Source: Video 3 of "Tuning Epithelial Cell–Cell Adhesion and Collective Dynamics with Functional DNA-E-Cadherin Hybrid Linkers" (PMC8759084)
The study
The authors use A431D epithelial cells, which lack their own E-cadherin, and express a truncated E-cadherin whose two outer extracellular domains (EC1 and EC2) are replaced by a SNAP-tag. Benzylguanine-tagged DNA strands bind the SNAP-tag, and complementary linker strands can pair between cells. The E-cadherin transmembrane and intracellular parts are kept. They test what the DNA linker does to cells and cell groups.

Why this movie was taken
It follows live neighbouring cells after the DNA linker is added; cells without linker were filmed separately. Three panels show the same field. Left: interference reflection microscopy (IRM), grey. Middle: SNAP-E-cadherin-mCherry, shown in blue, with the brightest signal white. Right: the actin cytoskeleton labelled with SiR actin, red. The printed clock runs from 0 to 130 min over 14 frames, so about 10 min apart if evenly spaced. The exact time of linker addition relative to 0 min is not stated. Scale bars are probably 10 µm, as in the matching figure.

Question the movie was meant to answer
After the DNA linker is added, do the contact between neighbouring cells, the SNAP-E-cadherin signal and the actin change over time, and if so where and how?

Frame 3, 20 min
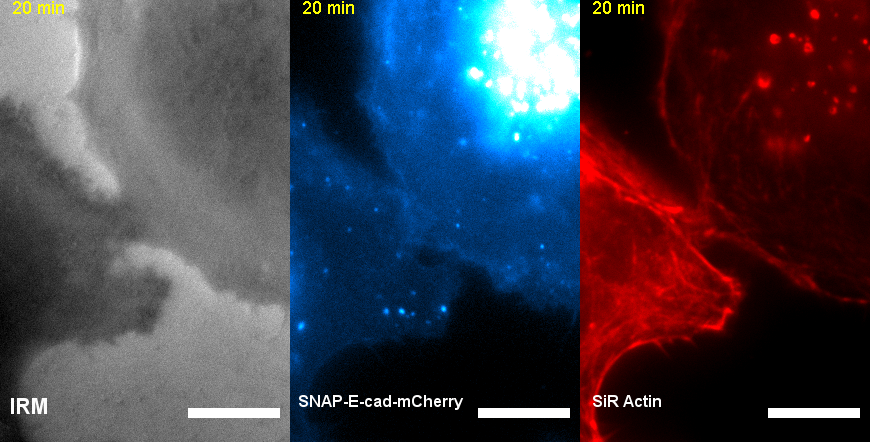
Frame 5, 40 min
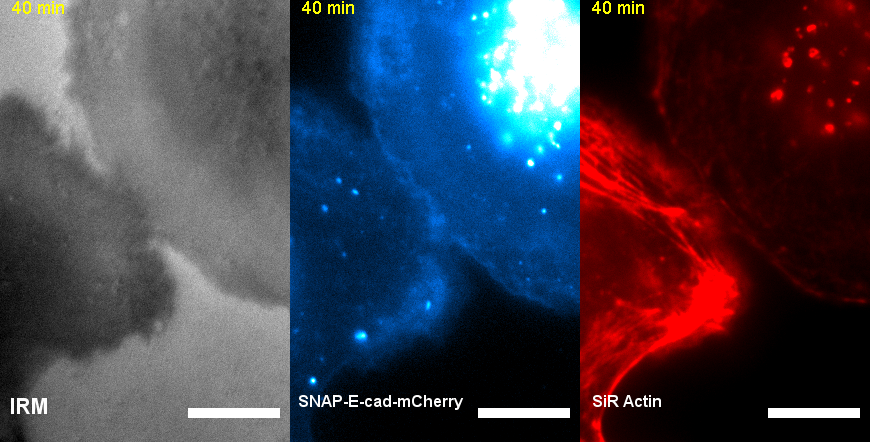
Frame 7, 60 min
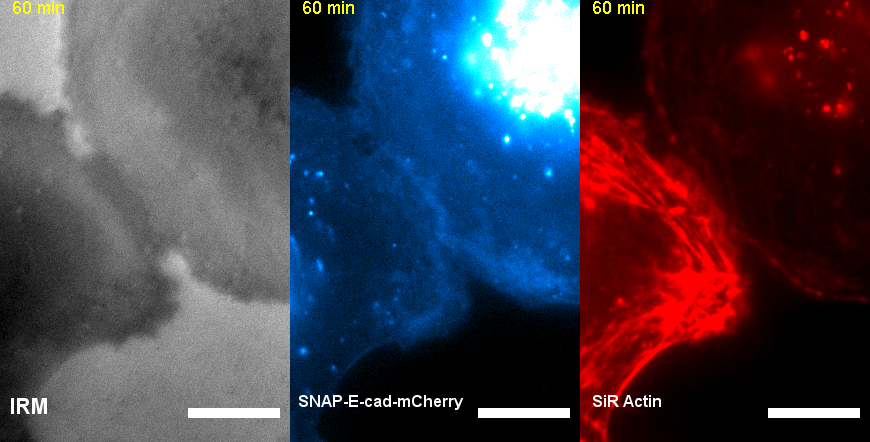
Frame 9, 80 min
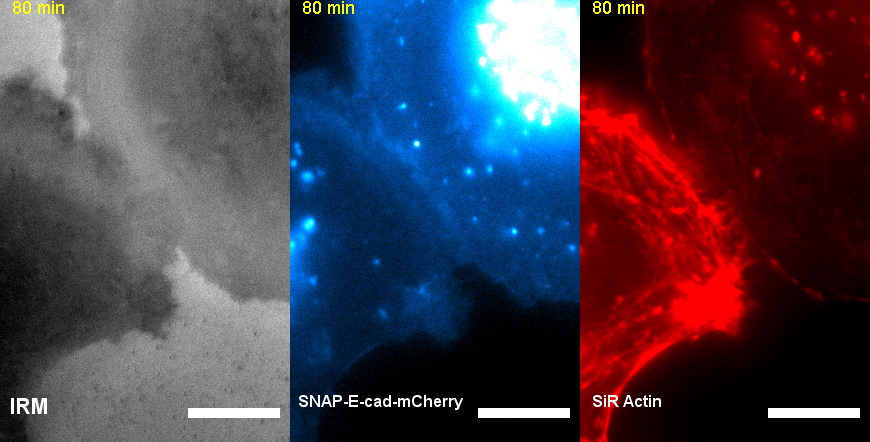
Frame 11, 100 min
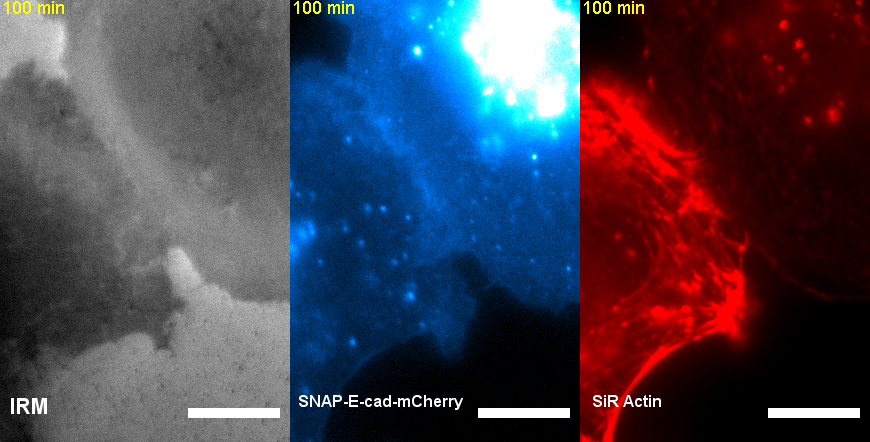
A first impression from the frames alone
Contact growth and actin remodelling outpace cadherin enrichment. Seen: the contact lengthens several-fold and actin aligns beside it, yet SNAP-E-cadherin makes only a faint line around 40-70 min, then a broad band and patches, with no line at 130 min. Known: native E-cadherin clustering uses cis as well as trans contacts, and the outer domains are missing here. Inference: DNA may supply trans pairing without lateral clustering, so sparse bonds could hold the contact; linkers pairing within one cell could also use up receptors. If so, actin reorganisation would not need dense cadherin clusters. Equally, the actin change may not depend on cadherin at all.

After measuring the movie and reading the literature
Cell contact grows, while its adhesion line stays faint
In one filmed pair of cells joined by a DNA linker, the contact lengthened about six-fold while the adhesion protein formed only a faint line, but this wide-field movie cannot tell weak enrichment from blur and overlap, and the paper's sharper images of other cells show clear enrichment.

This is one cell pair in one movie, and the tests that would settle cause (membrane dye, live confocal sections, a matched no-linker actin series) cannot be run on the files. Two A431D cells carrying a truncated E-cadherin meet through a DNA linker. The first reader saw contact and actin change greatly while the cadherin line stayed faint, and suggested trans bonds without lateral clustering.

Seen: the contact lengthens from 3.7 to 13.6 µm in an hour and to 23.9 µm at 130 min (hand-placed ends; registration within 0.1 px). A weak cadherin line exceeds every off-contact line in 10 of 14 frames, narrowly in two of them, and not at 0, 90, 120 and 130 min. The word 'outpace' is not supported: the line is already detectable at 10-20 min. Actin brightens mostly in the left cell and most at a free tip. Against a strictly one-sided reading, the right cell's contact-to-body ratio rises late, perhaps from stray light; and part of the left-cell rise is the cell moving into the measuring box.

Does faint mean sparse? The movie cannot say. It is wide-field, the lamellae differ in brightness, and one cell body is saturated. The peak is 0.53-0.69 of the two cells' summed signal in 14 of 14 frames, so stacking suffices and concentration is neither shown nor excluded. Late patches lie where IRM turns mottled; the 40-70 min line precedes that, which weakens the overlap account for those frames. On sharper optics the construct looks enriched: 1 of 1 complete-linker contact in Video 1 scores at least 1.85, against 0.27 for the single strand, though an interior line there scores 0.37. Averaged Airyscan profiles (n=23) resemble full-length cadherin. These are other cells at other times.

The paper already reports three-fold contact growth, actin remodelling, and clusters 'smaller and less organized' because EC1 and EC2 are absent (STED). So the cis-loss idea is printed, at the nanoscale, beside strong line-scale enrichment. The accumulation it claims is weakly visible in this movie, whose no-linker control is IRM only. The legend and Methods disagree on whether filming began at once or 20 min after linker.

The nearest other paper opened shows extensive interfaces and dense cortical actin from the E-cadherin tail without its ectodomain. What is left is descriptive.

I give optical under-reading 0.55, sparse bonding as main cause 0.12, and about 0.25 to what one pair cannot resolve. Interest is low.

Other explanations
1. Trans pairing without cis clustering, so that sparse bonds hold the contact (first reader). For: EC1 and EC2 are missing; STED shows smaller, less organised clusters. Against: the linker profile peaks at about 0.92 over a 0.25 flank (by eye, n=23), close to full-length E-cadherin, so lost cis contacts do not prevent line-scale enrichment. No tail or cis mutant was tested. About 0.12 as main cause.

2. Actin and spreading change partly independently of cadherin. For: the largest brightening is at the free tip and the left cell dominates. Against: box filling by the moving cell explains part of that; the right cell's contact-to-body actin ratio does rise late; the paper's no-linker contact did not lengthen and lacked parallel fibres. No matched live actin control. About 0.15 as cause of most of the actin change; a separate question, so not exclusive of the others.

3. Receptor internalisation or bleaching thins the line late. For: linker decay over hours, early mCherry drop. Against: right lamella stays about 113-149 from 20 to 130 min. About 0.05.

4. Linkers pairing within one cell use up receptors. No test available. About 0.03.

5. Cannot be assigned between these from one pair: the remaining weight, about 0.25.

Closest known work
PMC8759084 (source, opened): same movie; already reports contact growth, actin remodelling and poorer clustering attributed to missing EC1/EC2. It differs in claiming accumulation in this movie.

PMC9892004 (nearest other paper; passages opened): a GFP/nanobody outer part on the E-cadherin tail, with no cadherin ectodomain, gives extensive interfaces and dense cortical actin; other tails give small, highly enriched interfaces; a tail-less tether makes only a small contact. Different linker, cells and assay. I did not read its numerical enrichment value for the E-cadherin tail.

PMC4728362 (passages opened): functional adhesions need cis, trans and actin interactions together. FRAP of mutants in other cells.

PMC9299298 (passages opened): simulation; weak cis binding favours large clusters, actin helps or hinders.

PMC3847041 (passages opened): N-cadherin cis and trans mutants in living cells; passages read gave no contact-growth timing.

PMC12783686 (abstract only): beta-catenin condensation clusters cadherin through the tail.

Left as new: only that in this one live pair the wide-field line is weak and falls to control level in 3 of the last 5 frames. That is a description, not a mechanism.

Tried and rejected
Automatic substrate masks overestimated early contacts (13.8 µm at 0 min, non-monotonic), so tips were placed by hand. The actin-step boundary was jagged and offset, so its null result was not counted for the faint-line reading. Drift rejected (0.1 px). A cadherin delay behind contact growth was not found: the line is present at 10-20 min. Absolute cadherin trends rejected (early drop); tip actin not compared in absolute terms (clipped, and its box fills as the cell moves). A strictly one-sided actin response was dropped, because the right cell's contact-to-body ratio rises late. Controls at 0 and 10 min cross bare glass and are weak.

